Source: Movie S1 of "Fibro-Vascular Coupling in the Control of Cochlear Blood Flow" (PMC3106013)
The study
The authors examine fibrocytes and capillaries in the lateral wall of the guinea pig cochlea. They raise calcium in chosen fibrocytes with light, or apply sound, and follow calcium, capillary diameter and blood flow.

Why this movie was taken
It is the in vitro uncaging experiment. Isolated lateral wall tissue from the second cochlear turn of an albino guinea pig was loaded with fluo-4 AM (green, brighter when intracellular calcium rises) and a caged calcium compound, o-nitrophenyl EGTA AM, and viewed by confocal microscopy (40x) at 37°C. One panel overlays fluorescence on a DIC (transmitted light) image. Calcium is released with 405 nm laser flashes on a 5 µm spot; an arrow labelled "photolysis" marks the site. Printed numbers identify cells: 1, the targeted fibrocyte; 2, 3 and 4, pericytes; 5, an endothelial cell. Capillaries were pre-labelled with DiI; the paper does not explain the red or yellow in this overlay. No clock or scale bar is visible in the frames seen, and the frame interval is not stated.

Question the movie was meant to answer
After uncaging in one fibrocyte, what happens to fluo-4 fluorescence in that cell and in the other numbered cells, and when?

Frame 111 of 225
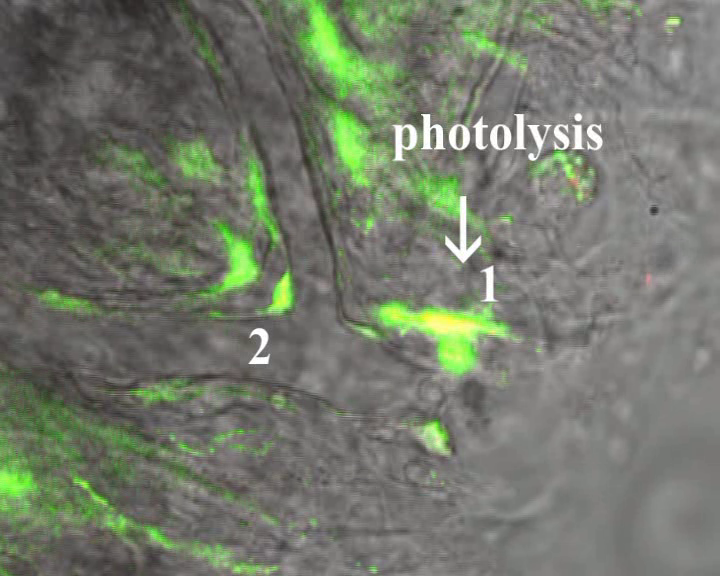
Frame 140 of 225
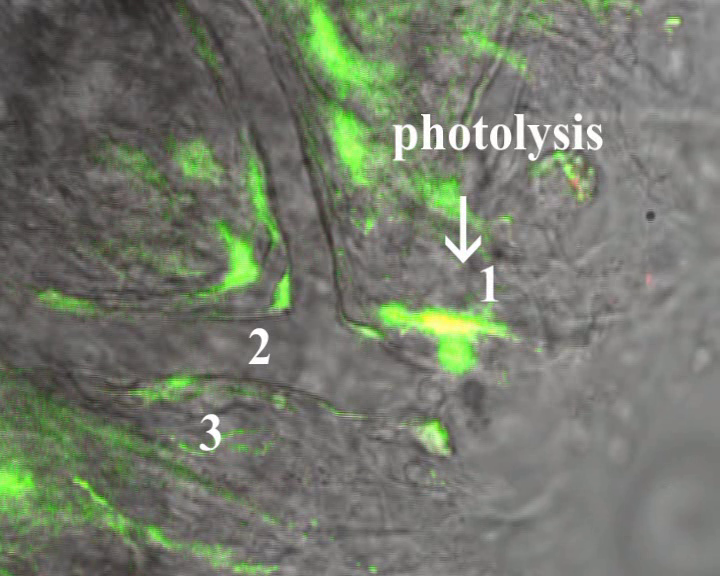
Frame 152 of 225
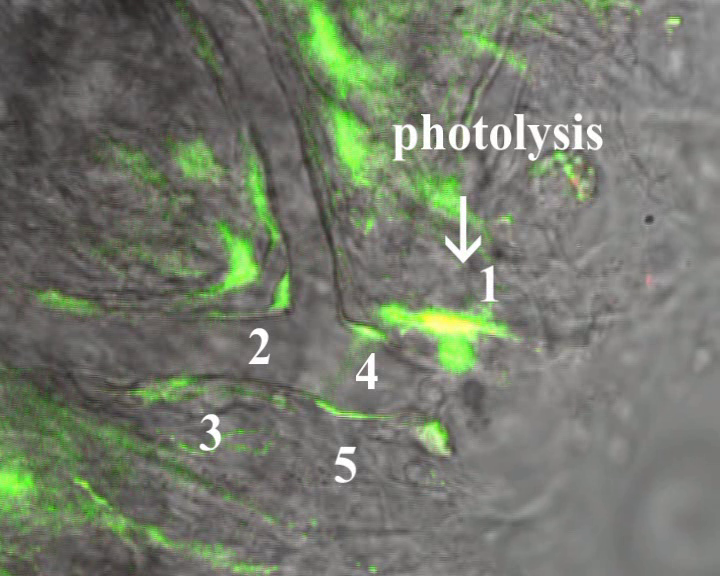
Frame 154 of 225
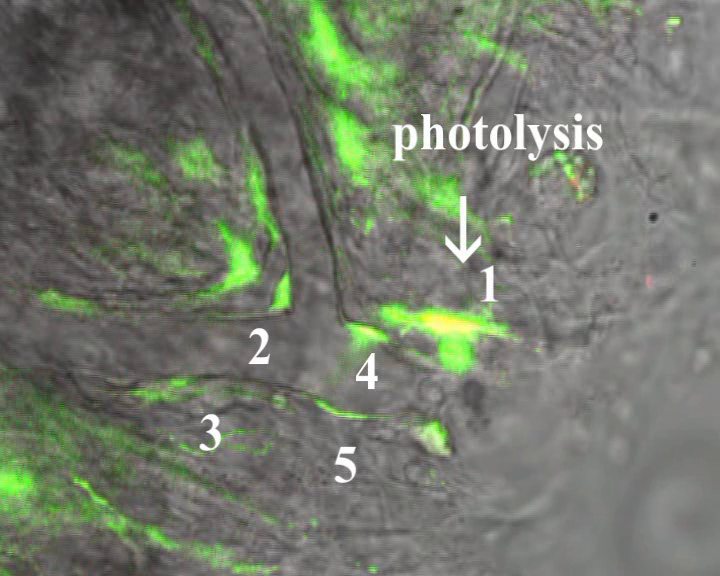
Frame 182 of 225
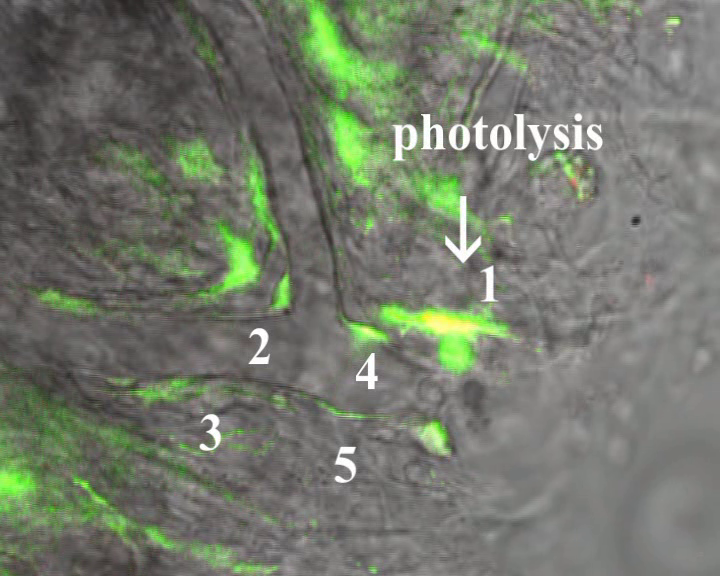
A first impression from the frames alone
Pericyte 4 and endothelial cell 5 brighten in the same scan, joined by a faint band across the lumen; they may form one circumferential unit. Seen: both make their large step at 145, and a diagonal fluo-4 haze appears between them in that scan. It is strongest beside pericyte 4 and nearly gone by 182, while pericyte 4 widens toward the lumen side. Established: pericyte processes can wrap capillaries, and pericytes can couple to endothelial cells. Inference: the haze could be an out-of-focus pericyte process or endothelial sheet above or below the plane. The thin line called cell 5 might then be a coupled partner, or even the far edge of a wrapping process of pericyte 4. Their different decay (5 fades from 154 while 4 rises further) favours two compartments or two cells.

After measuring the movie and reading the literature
A calcium-lit strand joins two numbered vessel cells
In one recording, after calcium was released in a nearby cell, two spots on opposite walls of a small cochlear vessel lit up joined by a narrow strand and peaked one after the other, which suggests one wrapping pericyte or two closely linked cells, but no test here tells these apart.

The tests that would settle this, markers in a z-stack, dye transfer and a gap-junction block, cannot be run on this movie, and the one order test that could be run, onset, gave no clear winner. What follows rests on one strand in one recording.

After uncaging in a fibrocyte, a vessel branch beside it responds on both walls: pericyte 4 near the fibrocyte, and a thin crescent printed as endothelial cell 5 opposite. The first reader saw a faint band between them.

The band is real. The movie holds 25 scans, each shown for about nine frames. At scan 16 (frame 145) a strand about 14 px wide and 69 px long links the lumen face of cell 4 to the left end of crescent 5, with zero flanks at mid-length. There it goes from about 1 to 17, then 21, and is at 3 by scan 20; clean lumen stays between -5 and +2.5. Tissue does not move, and the published still at 37.8 s shows it too. Blur is unlikely: glow ends within about 12 px of cells 2 and 4, although cell 3 has a weak broad tail.

The large step is shared, but peaks follow in sequence: crescent 5 at scan 16, strand at 17, cell 4 at 18. The scan 17 to 16 ratio climbs 0.83, 1.02, 1.23, 1.55, 2.01; the second value is not separable from its neighbours. Fig. 2B agrees for the large rise, with region 5 peaking a few seconds before region 4, although the caption lists 4 first. Against travel from 5 to 4, cell 4 has an early foot at least as large as that of 5, possibly part spill from the fibrocyte, and the strand fades faster than either end. Peak order is therefore not proof of direction.

A thin process slightly out of focus is the best explanation. Whose it is remains open. Pericyte processes encircle capillaries in Fig. 1F and Fig. S5, and cell 4 lights a second arm, so I narrowly favour one wrapping pericyte. But Fig. S5 also labels thin wall slivers as endothelial, which keeps a coupled pair close behind. Different decay does not decide, since one brain pericyte can have separately timed parts.

Wrapping pericytes and pericyte-endothelium spread are known; the nearest is retina. What is left as new is this single transverse instance and the 5-before-4 peak order, which the paper plots but does not discuss in the passages read.

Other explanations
1. Pericyte 4 plus a separate endothelial cell 5, coupled or signalling locally: about 35%. For: authors' label, thin endothelial slivers in Fig. S5, different decay, known coupling. Against: nothing in the movie; not separable without markers or dye.
2. Independent cells answering a shared diffusing messenger, with an unrelated sheet glowing between: about 12%. For: early foot at both ends. Against: the strand ends on both and peaks between them.
3. Out-of-focus glow from 4 and 5: about 5%. For: cell 3's weak tail; R2 0.80-0.90 for a sum of the two ends. Against: 69 px in one direction, zero flanks, about 26% of cell 4's mean step at mid-length versus about 5% for cell 3's tail, faster decay than either end.
4. Dye leaking into the lumen: under 3%. Against: narrow sides, no drift seen.
5. Codec, drift or focus artefact: under 3%. Against: zero shift, and seen in Fig. 2A.

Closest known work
Nearest: PMC7296038 (opened): retina; stimulating a pericyte sends calcium along the vascular branch, abolished in non-targeted cells by a gap-junction blocker. Same: spread through pericytes and, its authors argue, endothelium. Differs: along the vessel, with blocker and reporter; here round one vessel, cochlea, no blocker.
PMC3106013 (source, opened): same event; traces and still show it, wrapping processes in Figs 1F and S5; no link drawn.
PMC8294852 (opened): brain capillary pericytes have asynchronous calcium in body and processes, so different timing can occur in one cell. Differs: spontaneous, mouse brain.
PMC4865043 (opened): kidney vasa recta pericytes and endothelium electrically coupled; mainly voltage.
PMC3537675 (opened): choroid mural cells with protruding body and encircling processes; morphology and contraction.
PMC8861442 (opened): review of heterocellular gap junctions.
Left as new: only this instance, a transient transverse strand between a cochlear pericyte and the opposite wall, with ordered peaks. Not found in nine searches of titles and abstracts.

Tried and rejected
Corrected on re-check: the 'cell 2' halo controls in checks were placed off the cell and are withdrawn; a check replaces them. It supports the reading for cells 2 and 4 and goes partly against it for cell 3 (weak tail to about 36 px). The fibrocyte 1 profile in a check starts at the blob centre and reaches about zero by about 28-32 px. The lumen control in a check was contaminated; in a check only tiles at x>=212 count, since those at x180-196 lie on or beside cell 3.
Onset order: attempted and failed; both ends have an early foot and cell 4's is at least as early. Only peak order is claimed. Core of cell 4 is clipped, so its ratio is unreliable. Far part of the strand has a wide interval. Vessel-width profile unusable, as fluorescence leaks into red. Drift, codec refresh and single-channel rounding rejected.

